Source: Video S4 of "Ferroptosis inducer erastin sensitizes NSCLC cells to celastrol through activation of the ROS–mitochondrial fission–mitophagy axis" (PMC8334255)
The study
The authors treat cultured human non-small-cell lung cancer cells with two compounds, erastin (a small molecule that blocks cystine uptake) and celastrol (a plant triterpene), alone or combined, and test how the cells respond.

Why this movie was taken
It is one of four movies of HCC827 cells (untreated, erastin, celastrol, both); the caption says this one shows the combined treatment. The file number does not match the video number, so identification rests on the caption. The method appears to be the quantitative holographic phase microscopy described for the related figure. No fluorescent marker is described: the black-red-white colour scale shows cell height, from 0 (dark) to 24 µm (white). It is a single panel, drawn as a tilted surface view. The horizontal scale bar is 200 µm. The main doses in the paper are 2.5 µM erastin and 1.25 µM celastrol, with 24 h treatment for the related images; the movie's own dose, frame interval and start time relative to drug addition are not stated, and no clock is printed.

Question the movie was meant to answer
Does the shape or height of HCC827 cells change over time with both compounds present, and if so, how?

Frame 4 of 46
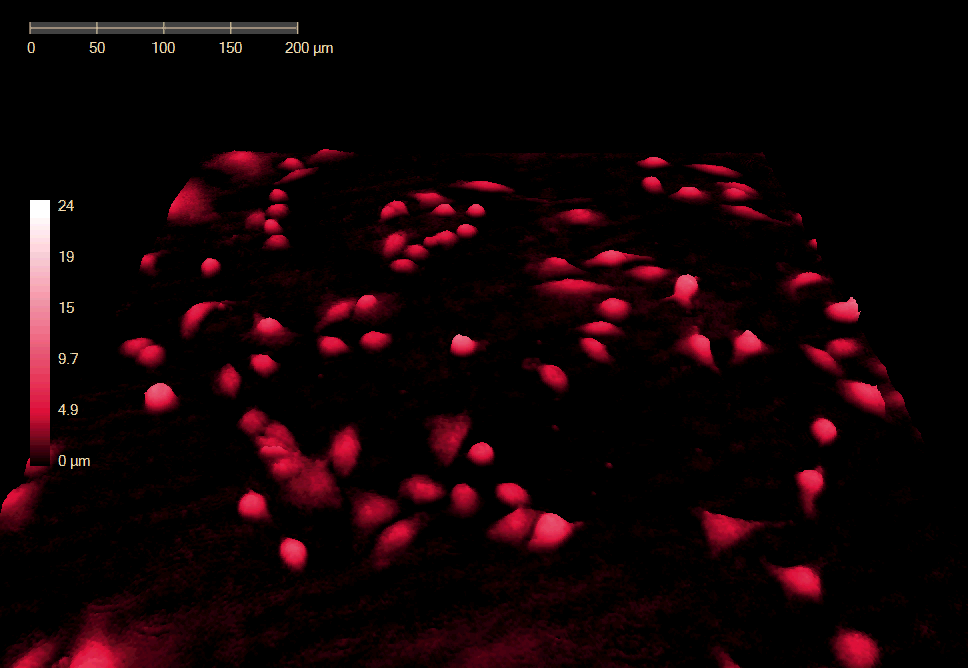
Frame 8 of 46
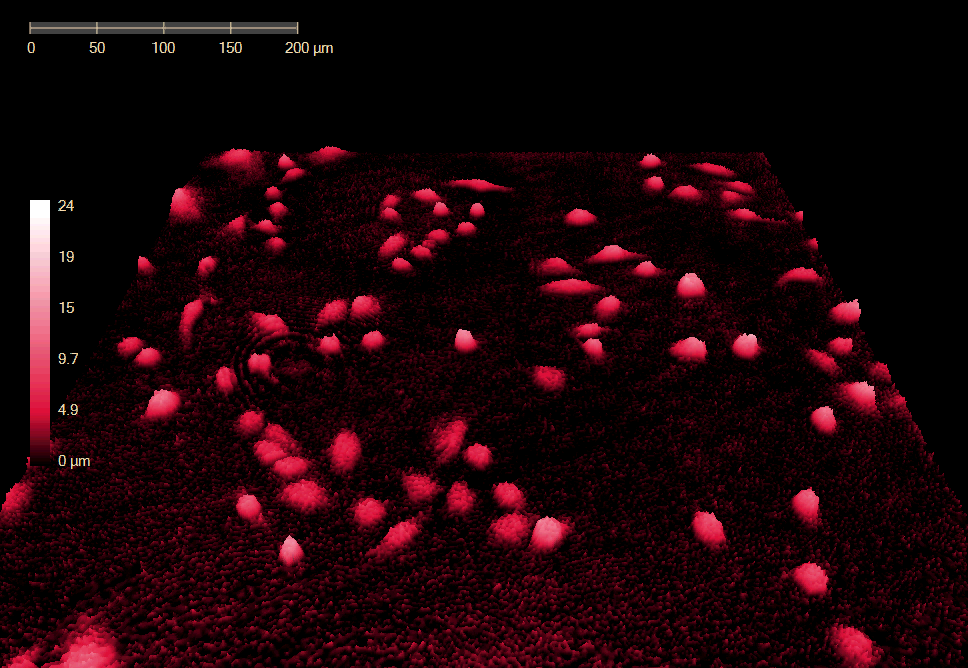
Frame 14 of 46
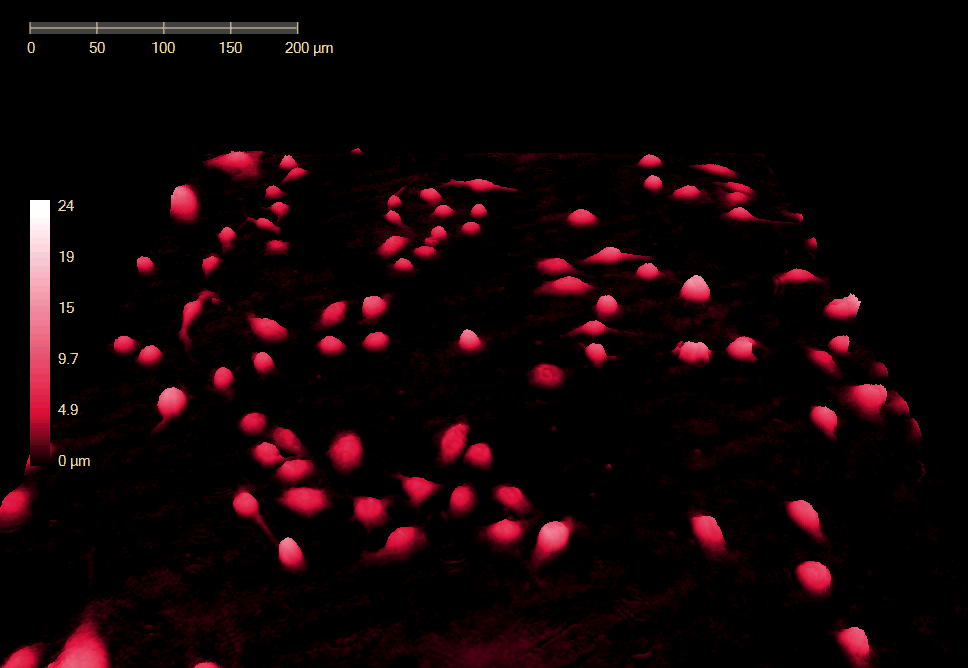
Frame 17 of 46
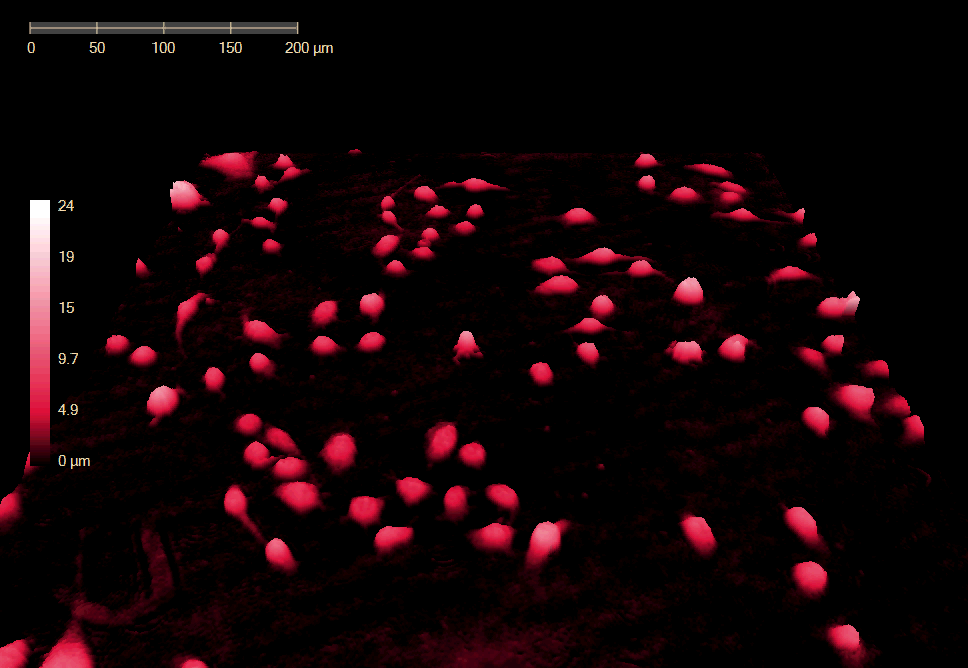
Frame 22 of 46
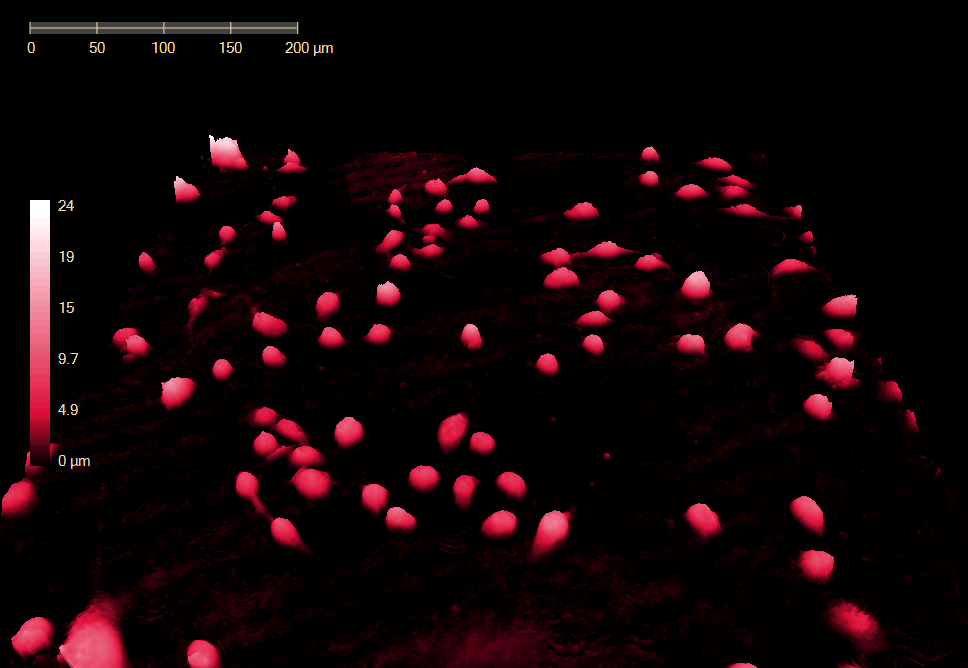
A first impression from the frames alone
Sudden rounding, a long hold, then collapse: possible mitotic arrest and death in mitosis. Seen: one spindle-shaped cell becomes a tall ball by about frame 4, while most neighbours are still spread. It never divides, and it drops at frames 33-34. The corner cell is broad at about 19-32, becomes a firm dome within one step at 33, holds without dividing and collapses at 43-45. By contrast, the dome at frame 1 divides within one frame. Established: mitotic rounding is fast and tall, and a blocked spindle can hold cells round until they die; celastrol is thiol-reactive. Inference: failure to divide argues against normal mitosis but does not exclude arrested mitosis, so some rounding may be cell-cycle driven rather than adhesion failure.

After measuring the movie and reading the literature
Drug-treated cells round up slowly and stay round
The tall cell taken for one stuck in division took many frames to reach full height, as 39 of 44 tracked neighbours also rose, whereas visible divisions in the other movies rounded and split within a frame or two; no division marker was used, so arrest in this one cell is unlikely but untested.

Mitotic arrest cannot be tested directly here: no chromatin, spindle or phospho-histone signal was recorded and the frame interval is not stated. What can be tested is whether the two cells behave like dividing cells or like their neighbours.

The ball cell does hold tall without dividing and drops at frames 33-34. It climbs from 7.9 to 15.8 µm over frames 1-8 and on to 18.8 µm at frame 23. One measurement favours the first reader: its early rise is fast, 2nd of 44 tracked cells over three frames and 3rd in a single step once noisy frames are dropped. Others do not. Its full rise takes 15 frames, the median of the 44; adjacent cells round at frames 5-8; 39 of 44 cells rise more than 1.3-fold, 43 hold, and 31 later lose a quarter or more of peak height. The cell left after the drop is smaller but still domed.

The other movies supply the positive control. About 19 separate divisions, counted by eye, go from a flat cell to a dome or a pair within one or two frames. An abrupt-rise search finds 26, 39 and 24 events in untreated, erastin and celastrol movies, of which 0, 1 and 1 stay tall; these counts include noise. In the combined movie it finds three, two on a noisy frame, none dividing and none the ball. The frame-1 dome divides normally. Celastrol-only cells divide too, though one sudden, long-held tall cell in that movie remains unexplained.

The corner cell was already domed at frames 14-17, then broad. At frame 33 it becomes compact while its integrated signal jumps 27% and a joined neighbour disappears. Overlap, contact or reconstruction error explains this at least as well as rounding.

The best explanation for the ball is the drug-pair rounding shared by 39 of 44 tracked cells in this field. That they are mostly in interphase, losing adhesion and dying is inference, supported by the paper's PI staining but not tied to these cells. The paper already reports that most cotreated cells become small and round and shows it at 12 and 24 h. Gradual rounding before death is known from phase imaging (PMC6994697). Celastrol can disorganise spindles in HeLa (PMC2859055), so arrest in the ball stays at about 10%. What is left as new is slight: none of 25 short tall tracks in the combined movie divided, which is expected in a dying culture.

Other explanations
1. Ball cell in mitotic arrest, then death (about 10%, raised from 6% after). For: fast early rise (2nd of 44 in µm over three frames), long hold, no division; celastrol at 2-4 µM disorganises HeLa spindles (PMC2859055). Against: full rise takes 15 frames, adjacent cells do the same, and celastrol-only cells here still divide.

2. Corner cell in mitotic arrest (about 5%). For: one-step rise at 33, no division. Against: earlier dome, 27% jump in integrated signal, neighbour lost in the same step. Overlap, contact or a phase-reconstruction change is likelier; I cannot separate them.

3. Reconstruction or display artefact for the population rise (about 3%). Against: outlines shrink too (median area 0.72 at frame 20 against frame 1), fixed colour scale, controls stay flat. Noisy frames and lateral jitter of up to about 6 px exist.

4. Some other rounded cells are mitotic (about 15%). Not excluded, not specifically supported.

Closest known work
Nearest: PMC8334255 (source, opened): same cells and drugs, population rounding at 12-24 h reported. Left over: single-cell timing, which is descriptive.

PMC6994697 (opened in passages): phase imaging of dying prostate cells, describing gradual rounding and loss of surface contact under several treatments. Same kind of optics and behaviour; different cells and drugs.

PMC2859055 (opened in passages): celastrol disorganises mitotic spindles at 2-4 µM with interphase microtubules relatively intact, and favours death of vinblastine-arrested HeLa cells. Makes arrest plausible; different dose, cells and prearrest.

PMC4196165 (opened in passages): celastrol paraptosis with vacuoles in breast and colon cells; vacuoles not resolvable here.

Not opened, abstracts only: PMC4669742, PMC4741730, PMC6360154 (G2/M arrest with celastrol or a celastrol pair) and PMC2873437 (G0/G1 arrest).

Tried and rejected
- My own first claim that the ball is average in speed: withdrawn. Without noise frames it is 3rd of 44 in one-step ratio and 2nd in three-frame rise; only its full 10-90% time (15 frames) is average.
- Solitary rounding among spread neighbours: rejected.
- Corner cell as a clean rounding event: rejected.
- Height above control mitotic domes as strong evidence: downgraded, projection heights are approximate.
- Celastrol-only sudden tall cell as a matching arrest: origin unclear beside a giant cell, with lobes; left open.
- Control event counts (26, 39, 24) are not division counts: they include noise spikes; after removing repeats, short tall tracks number 18 (celastrol), 23 (untreated) and 37 (erastin), not all of them viewed.

